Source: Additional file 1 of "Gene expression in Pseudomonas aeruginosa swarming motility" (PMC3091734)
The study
The authors grow the bacterium Pseudomonas aeruginosa on semi-solid agar and use microarrays to compare gene expression between bacteria from different parts of a swarming colony and bacteria on the same medium dried longer so that they cannot swarm.

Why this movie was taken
It illustrates the swarming motility assay itself. It shows one whole Petri dish of wild-type strain PA14 on M9DCAA medium with 0.5% agar, incubated at 30°C. In the paper's standard assay, 5 µl of cell suspension is placed at the centre of the plate. The images are ordinary colour photographs from a Canon 10D camera with a 28-80 mm lens; there is no fluorescent marker, and single cells are not resolved. There is one panel. One image was taken every 3 min over 21 h 45 min; the red number on the right is apparently the image counter (00009 in the first frame, 00434 in the last). There is no scale bar, and the dish diameter is not stated.

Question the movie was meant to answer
How does the bacterial population occupy the agar surface over time: when, how fast, and in what shape, if it spreads at all?

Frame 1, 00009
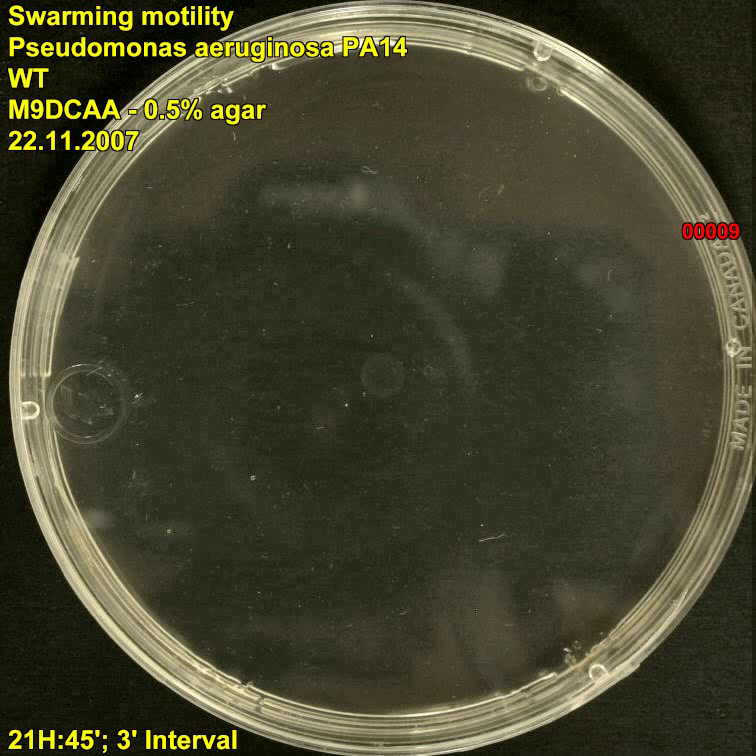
The system is a population of *Pseudomonas aeruginosa* PA14 placed as a drop on soft, moist agar rich in amino acids and sugar. Each rod-shaped cell carries a polar flagellum, but a cell on a surface can swim only within a film of liquid. From other work, swarming in this species requires flagella plus rhamnolipids and their precursors, surfactants that lower surface tension so the film can spread. Quorum sensing through the Rhl system switches on rhamnolipid synthesis, so a population usually has to grow dense before it can move outward together. Surface wetness matters too, which is why the study's over-dried plates serve as a non-swarming control. The movie asks when this population leaves its starting spot, how fast, and in what shape.

At present the bacteria remain where they were deposited. The inoculum forms a faint round patch at the plate centre with no outgrowths, and the surrounding agar shows no visible colonisation. With no label, a population shows mainly by scattering light, so the patch's faintness suggests that the cells are still sparse, though residue from the drop could contribute. They are probably adapting to the surface and beginning to divide, but neither process can be seen at this scale.

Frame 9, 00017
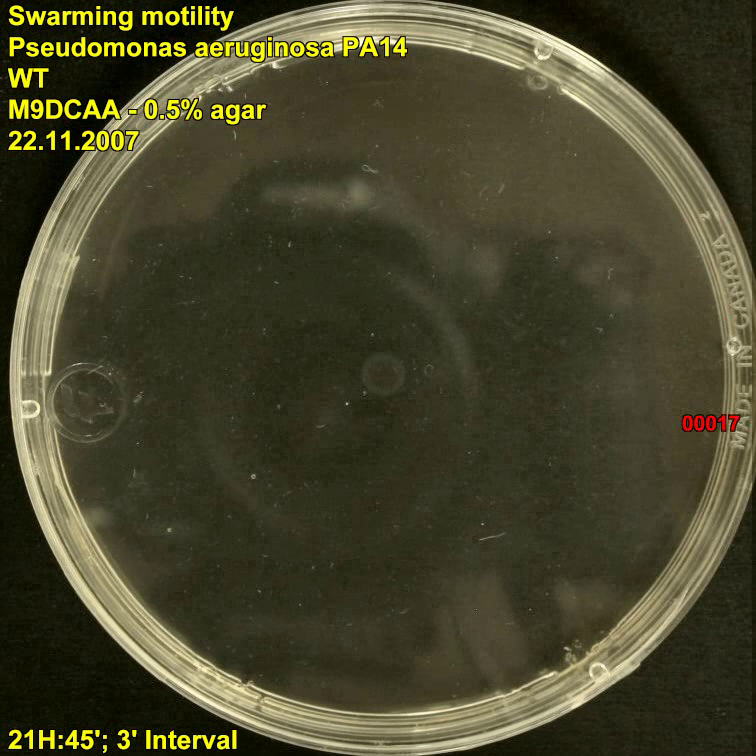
The population is still confined to its starting spot: over these 24 minutes the patch keeps the same diameter and sends out no tendrils or spreading film. Its rim, already the brighter part in the first image, gains about a fifth in contrast, while its middle does not change. Empty agar and dust nearby do not brighten with it, so the change belongs to the spot rather than to the lighting. Cells may be dividing at the edge, where founders collected and unused nutrients lie close by, but the drop drying into the agar could raise the rim's contrast too.

The lack of spreading fits the expected lag. *P. aeruginosa* typically needs roughly 40 minutes to an hour to double in comparable media at this temperature, so this interval probably allows less than one division. The population is therefore probably still too sparse for Rhl quorum sensing to drive much surfactant production. Individual cells may be swimming inside the patch, but its unchanged edge shows that they are not yet advancing together.

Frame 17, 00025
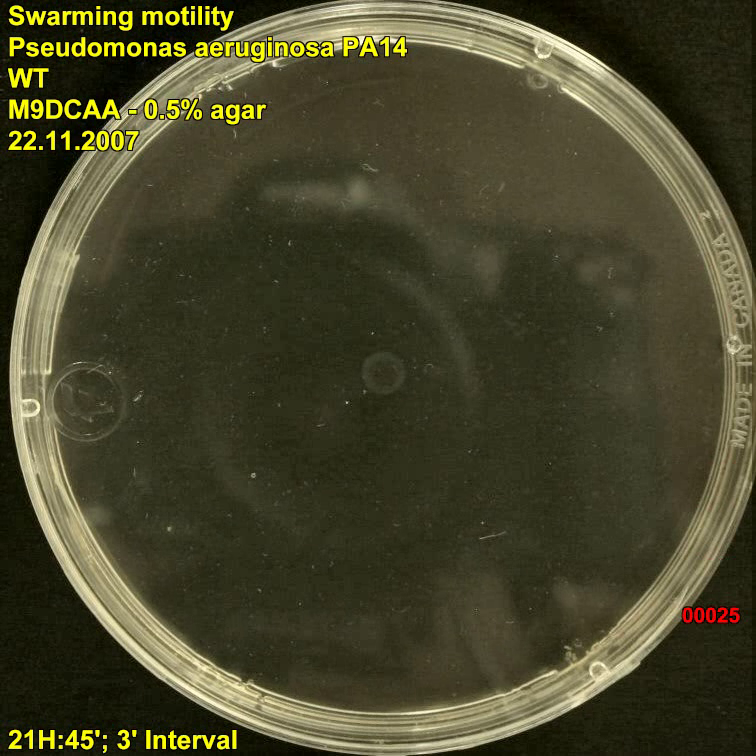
The population is probably already growing inside its spot, although it is still in its pre-swarming lag. Over these 24 minutes the patch keeps its diameter and round outline, and no film or tendril crosses its edge, but the rim gains roughly another fifth in contrast and now stands about 40% above the first image. The empty agar around it shows no such rise. Two similar fractional gains in a row are what steadily dividing cells would give; continued drying of the drop cannot be excluded as part of it.

About 48 minutes have now passed since the first note. If scattered light follows cell number, the rim has gained about half a doubling, so the bacteria seem to have resumed growth with little delay. That adds cells within the spot without widening it. The steady edge also suggests that the original drop has stopped spreading by wetting, so later expansion would need a new drive. Flagella may already be turning, but the bacteria probably still lack the density, surfactant and mobile fluid layer needed to advance together; none of these can be measured here.

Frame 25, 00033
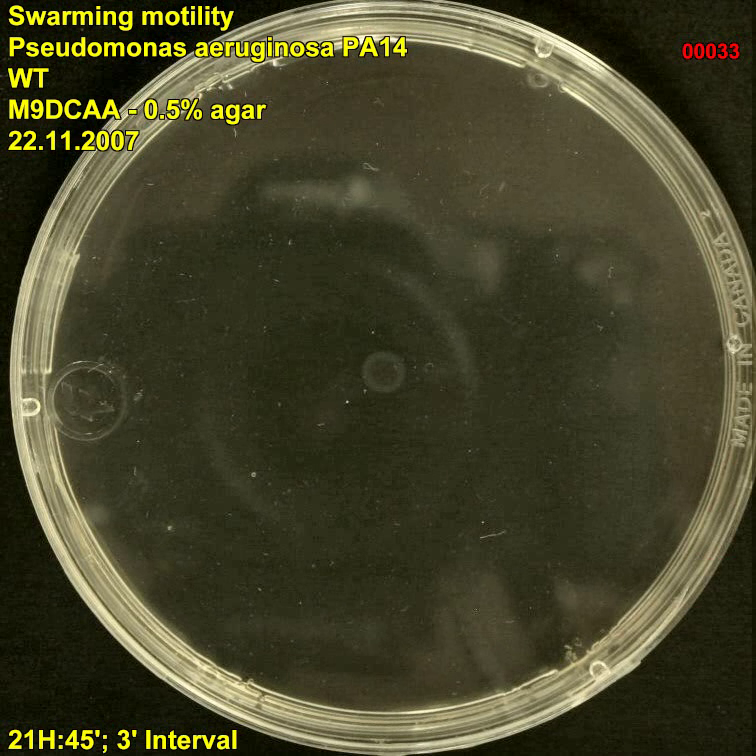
The bacteria are still held within their original spot, now about 72 minutes after the first note, with no film, tendril or hazy halo beyond its edge. The rim gains about another fifth in contrast, and the middle begins to brighten as well. This steady rise fits cells multiplying fastest, or simply being most numerous, where the drying drop concentrated them.

The missing halo is informative. In softer agar, around 0.3%, *P. aeruginosa* can swim through the water-filled pores and spread as a diffuse disc; at 0.5% the gel largely confines movement to its surface. The population therefore probably has to build its own mobile surface layer, drawing water from the agar and lowering surface tension with rhamnolipids. With the rim's scattered light up by about three quarters since the first note, probably somewhat less than one doubling of cells there, it has not visibly done so, and the lag continues.

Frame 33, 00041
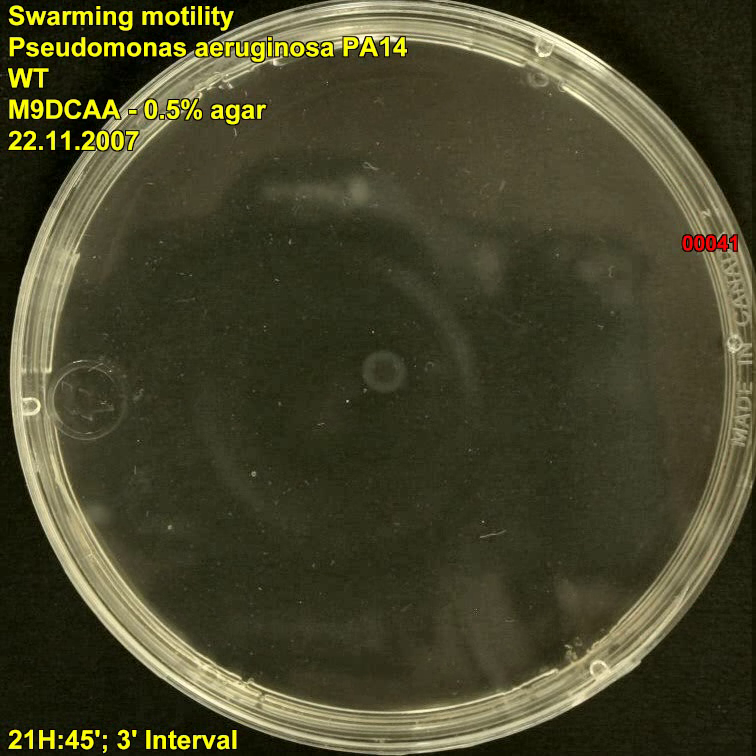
The population is growing in place. About 96 minutes after the first note, the rim of the spot is broader and scatters more than twice as much light as at the start, while the spot's diameter is unchanged and the agar beyond it remains uncolonised. The rim has brightened by a similar fraction in every interval, doubling about every 80 minutes, and nearby agar has not brightened with it. Such a steady proportional rise is what dividing cells would give, although scattered light need not follow cell number exactly and drying of the drop could still contribute.

The stronger rim suggests more cells there than in the middle. Probably the drying drop left more founders at its edge, and those cells can also draw amino acids and glucose from unused agar outside. Crowding should let Rhl signals accumulate, but the fixed edge shows that the population has not yet turned growth into collective outward movement.

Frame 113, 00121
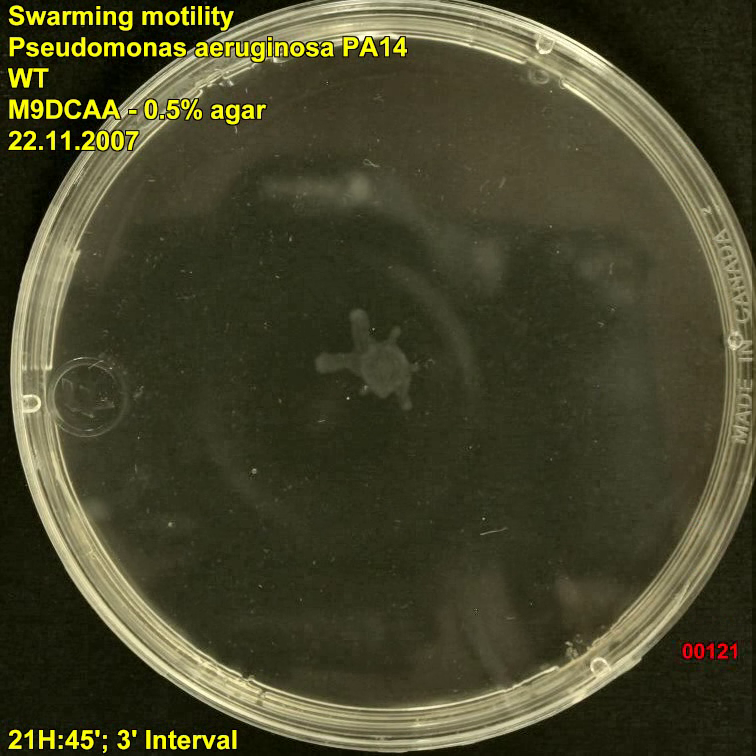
The population has begun swarming. After the lag, bacteria filled the original spot densely, then broke through its upper-left edge about 4 h after the first note. First one bulge formed, then two neighbouring tendrils, and within about 90 min several shorter ones had emerged around the rim. The longest now reach about one original spot diameter beyond it.

Growth alone should widen the spot more evenly, so these discrete, round-tipped tendrils suggest a collectively moving liquid film. Probably Rhl-driven rhamnolipids have lowered surface tension and drawn fluid outward, while flagella drive the cells within it. Small local differences in cell density or wetness could have decided which edge broke first; neither is measured here.

As the tendrils lengthen, the spot's dense rim loses about a third of its contrast while its middle holds steady, so cells are probably leaving the crowded edge for the tendrils, or that edge is thinning. The spot's loss of scattered light amounts to only about a quarter of what appears outside it, however. Most tendril cells are therefore probably newly divided, with the original crowd supplying the rest, although light from a thin film need not follow cell number exactly.

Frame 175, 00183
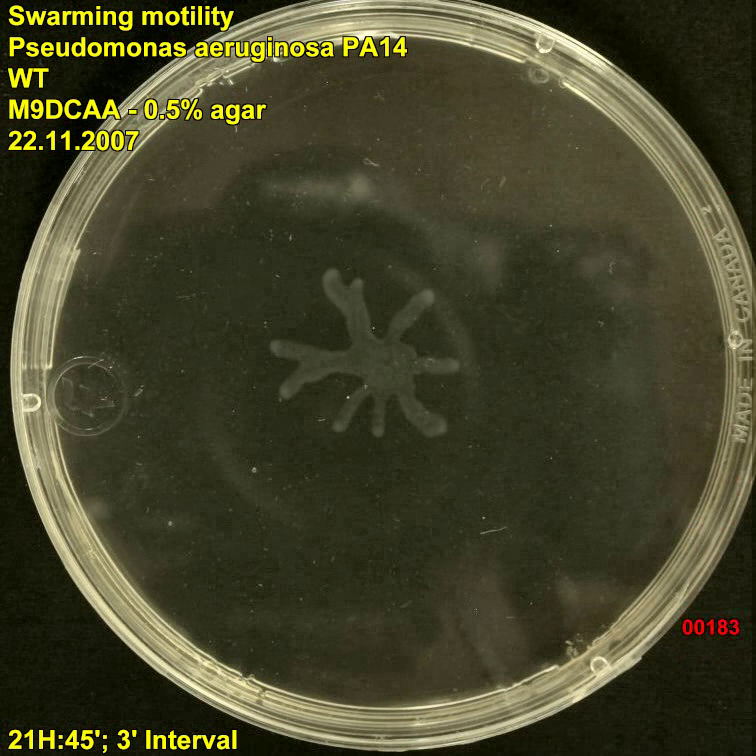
The swarm is now branching, turning a few outgrowths into a star that samples agar in every direction. Over these 3 h 6 min the oldest tendrils gained about one more original spot diameter and both forked, while the later ones lengthened by a similar amount and new ones filled the lower side, giving about nine tips. Tip advance stayed fairly steady, at perhaps half the early average rate. The original spot, now including its middle, went on fading by nearly a third, as if its cells kept leaving or its layer kept thinning.

The younger tendrils advance about as fast as the older ones, so speed depends on neither age nor length. Tips that propel themselves would behave this way, but so would arms fed by a shared outflow of fluid from the centre, and the movie cannot separate these. Tips look brighter than many of the shafts behind them, so cells are probably denser, or their layer thicker, at the front.

Forks diverge and neighbouring arms leave bare agar between them. From other work, the rhamnolipid precursors (HAAs) repel tendrils and di-rhamnolipids attract them (PMC10327653), so secreted surfactants may steer these arms. Competition for nutrients or fluid could also space them.

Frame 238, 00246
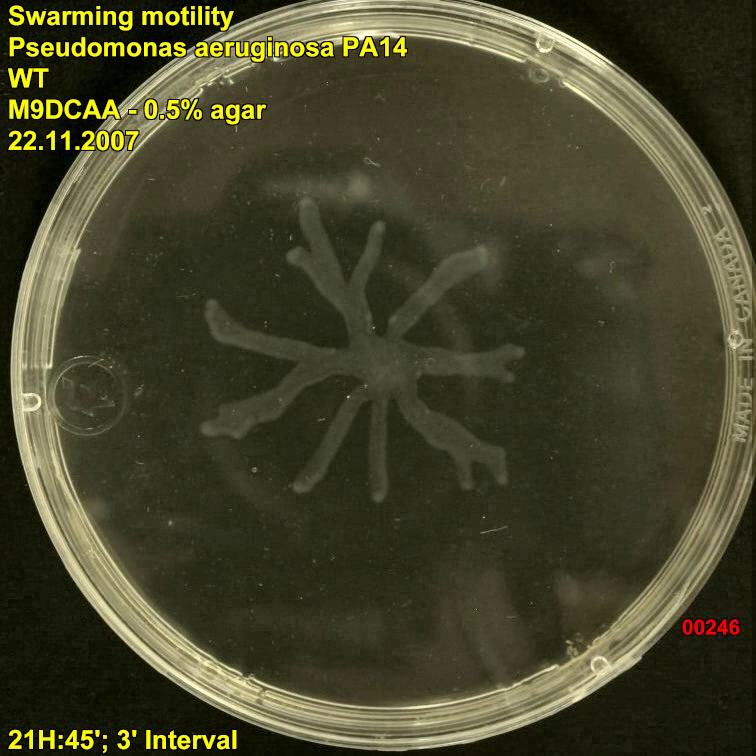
The swarm is expanding mainly at its fronts, and faster: in 3 h 9 min most arms lengthened by about one and a half original spot diameters, roughly half again the previous rate. The longest arms now reach over halfway to the dish wall. Most tips did not slow with distance or fall behind one another, which is easiest to explain if cells near the front help drive them. From other work, a reporter for the surfactant gene *rhlA* is active right at the advancing edge on soft agar (PMC3110244); other studies find rhamnolipid genes less expressed toward the front, where the surface-tension difference could pull fluid outward (PMC10540860). Neither is measured here.

No new arm left the centre; tips rose from nine to about twelve by branching at or near the fronts. The right-hand tip first broadened and flattened, then notched and split, the upper-left arm put out a prong just behind its tip, and the lower-right front formed two prongs whose outer one bent to run alongside its partner. The right-hand sequence suggests that a widening fluid front becomes unstable, though uneven wetness or cell density could also divide it. Branching starts new arms as the gaps widen, while the bare agar between them fits continued repulsion or local depletion.

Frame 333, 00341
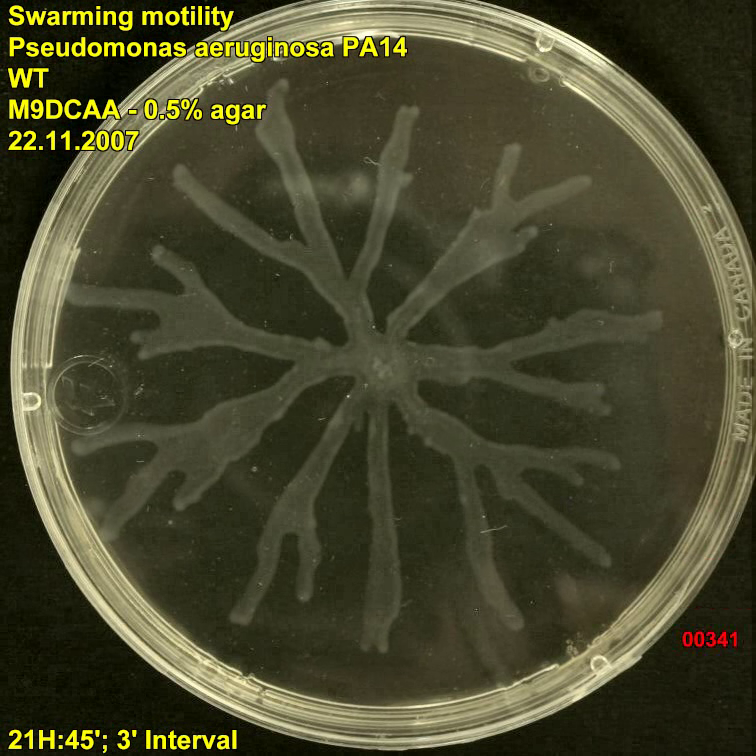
The swarm has now reached the outer agar, speeding up while repeatedly splitting at its fronts. Over 4 h 45 min, leading tips gained about three to three and a half original spot diameters, and their rate kept rising, from about 0.6 to 0.7 spot diameters per hour. Motility at the front was therefore increasing rather than merely sustained, perhaps because a growing population supplied more cells, surfactant or fluid. The foremost left-hand tips are at or near the dish wall.

Tips rose from about twelve to just over twenty, with no major new arm leaving the centre. The two left-hand arms widened into fans that now carry at least three prongs each, which supports the idea that a broadening front becomes unstable. Side bumps along the older shafts stayed small, so cells there are probably less able to advance, perhaps because they have used up nearby nutrients or have settled. The centre, which had faded earlier, brightened again by more than half and became patchy, so cells left behind are probably piling up there.

Prongs flanked by neighbours gained only about two spot diameters, and no arms fused. Local surfactant repulsion or shared depletion of nutrients or fluid could explain both patterns. The population thus reaches distant agar while still covering only about a third of the surface.

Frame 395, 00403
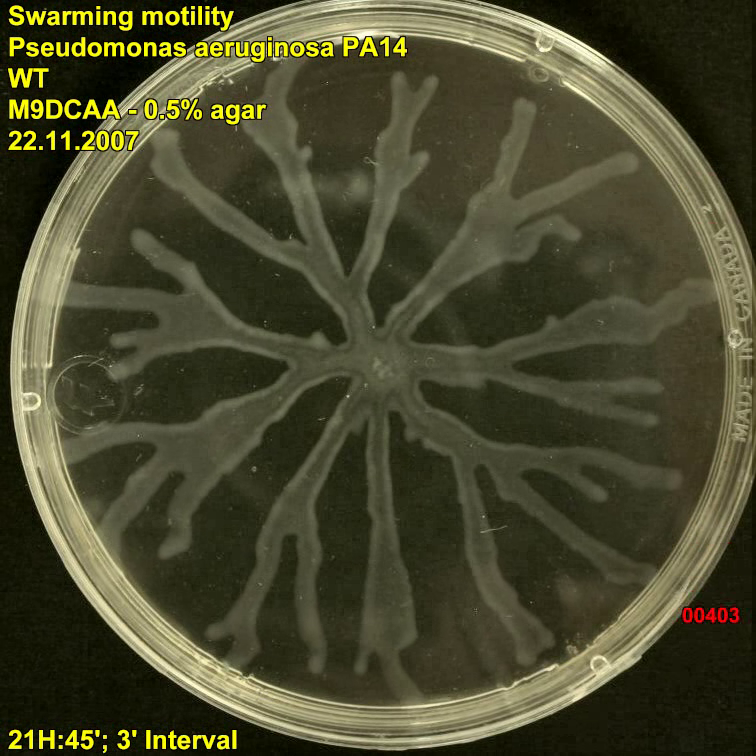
The swarm has started to slow as well as to run out of agar. Over these 3 h 6 min, free tips gained only about one to one and a half original spot diameters. They kept their earlier pace of about 0.7 spot diameters per hour for the first half hour or so, then fell to about a quarter of a diameter per hour by the end. More arms, including the longest right-hand one, reached the wall region, where the leading left-hand arms could already extend no further. Tips still well short of the wall slowed at the same time, however, so a plate-wide change such as drying or nutrient depletion probably contributes.

At least three fronts split anew, including the top one, and notches on the right and bottom arms lengthened into paired prongs. The lower-right front first flared into a blunt end, then notched into two lobes, again fitting instability of a widening front. Neighbouring arms still did not visibly fuse, even close together, and some flanked prongs lagged, as expected if surfactants repel or resources are shared.

Behind the fronts, many shafts now have denser-looking margins and fainter middles; on the bottom arm the margins gained about half in contrast or more while the shaft scarcely widened. Edge cells probably grow on nutrients diffusing from the bare agar, as suggested for the early spot's rim; surface relief of the film could add to this contrast.

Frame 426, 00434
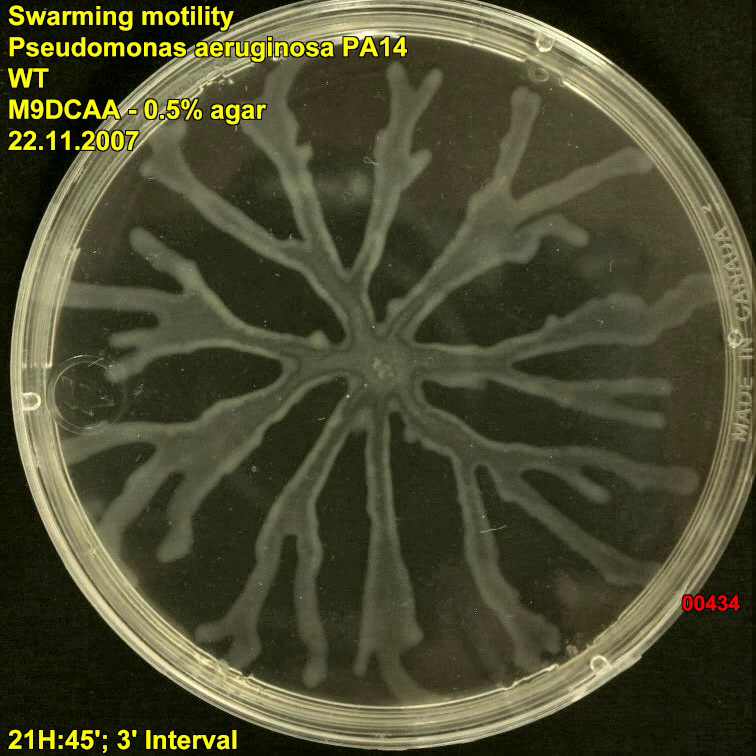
The swarm is nearly stopping as open agar runs out. Over these 93 minutes, most free tips gained only about a fifth of an original spot diameter, and the fastest about two fifths, or roughly 0.15 spot diameters per hour: less than half the average of the previous interval and a continuation of its decline. Several tips still short of the wall also slowed, so the wall alone cannot explain it; drying, nutrient depletion or surfactants from nearby arms may contribute.

The least-advanced prongs are those hemmed in by neighbours: on the left side several scarcely moved, while tips facing open agar on the upper and right sides kept creeping outward. The upper-left tip sprouted a side lobe, and the lower-left front widened sideways near the wall. No arms visibly fused, supporting local inhibition without separating surfactant repulsion from shared depletion.

The shaft margins grew denser by about another quarter while shaft middles hardly changed, so cells there probably keep growing in place after the fronts have slowed. Overall, after about 4 h confined to its spot, the population occupied the plate as a branched star, reaching the wall while leaving more than half of the agar bare.

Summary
A *P. aeruginosa* PA14 swarm turns local growth into collective travel. Cells probably become dense enough for Rhl quorum sensing to drive surfactant production, and then swim with flagella in a spreading film. These mechanisms come from other work, because the movie shows only the colony. Counted from counter 00009, the bacteria stayed in their round spot for about 4 h, while the light scattered by its rim doubled about every 80 min at first. They then broke out at the upper left, and by 5 h 36 min several round-tipped tendrils had emerged around the rim, probably filled more by new growth than by cells leaving the spot. By 8 h 42 min these formed a star with about nine tips. The star then gained tips by splitting at its fronts, reaching about twelve tips at 11 h 51 min and just over twenty at 16 h 36 min, when the first arms reached the wall region. Tips sped up throughout this period, then slowed from about 17 h onward, even well short of the wall. By 21 h 15 min, arms reached much of the dish edge and covered a little under half of the agar, with bare agar between them and denser shaft margins.

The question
The population spreads after a lag of about 4 h, as a branched star rather than a disc. Counters 00009–00041 show the confined spot, 00121 the recent breakout, 00183–00341 the extension and branching, and 00403–00434 the wall contact and slowing. Tips advanced about 0.7 original spot diameters per hour just after breakout, about 0.3 up to 00183, rose to about 0.7 by 00341, and fell to about 0.15 at the end. The movie answers shape clearly, and timing clearly relative to its first image, although the delay after inoculation is not stated. It answers speed only partly, because without a scale there are no absolute units. One plate cannot show variability, and the movie does not test the cause.

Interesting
1. The swarm advances at its tips while its flanks stay put. In the kymograph, which cuts one arm at a slant, the front moves steadily from about counter 208 to 255, then the shaft's lower edge barely moves for about 9 h while the shaft brightens. Flank cells may have lost motility, or the film edge may be pinned. The pattern is clear, the cause is not. Track labelled cells, and add water or rhamnolipid beside a flank.

2. Tips accelerate for about 10 h and then slow together, whether near the wall or far from it, and broad fronts split while neighbouring arms never fuse. This suggests a plate-wide limit such as drying or depletion, plus front instability and local inhibition. I am confident of the pattern, less of the cause. Compare rhlA, rhlB and rhlC mutants, and vary nutrients, wetness and dish size.

3. The centre fades as the arms extend, then brightens and looks granular by 00341, and by 00434 shaft margins look dense. Older cells may be building biofilm while edge cells feed from bare agar. This is tentative, because surface relief could contribute. Map thickness by profilometry, stain matrix and dead cells, and use growth reporters.

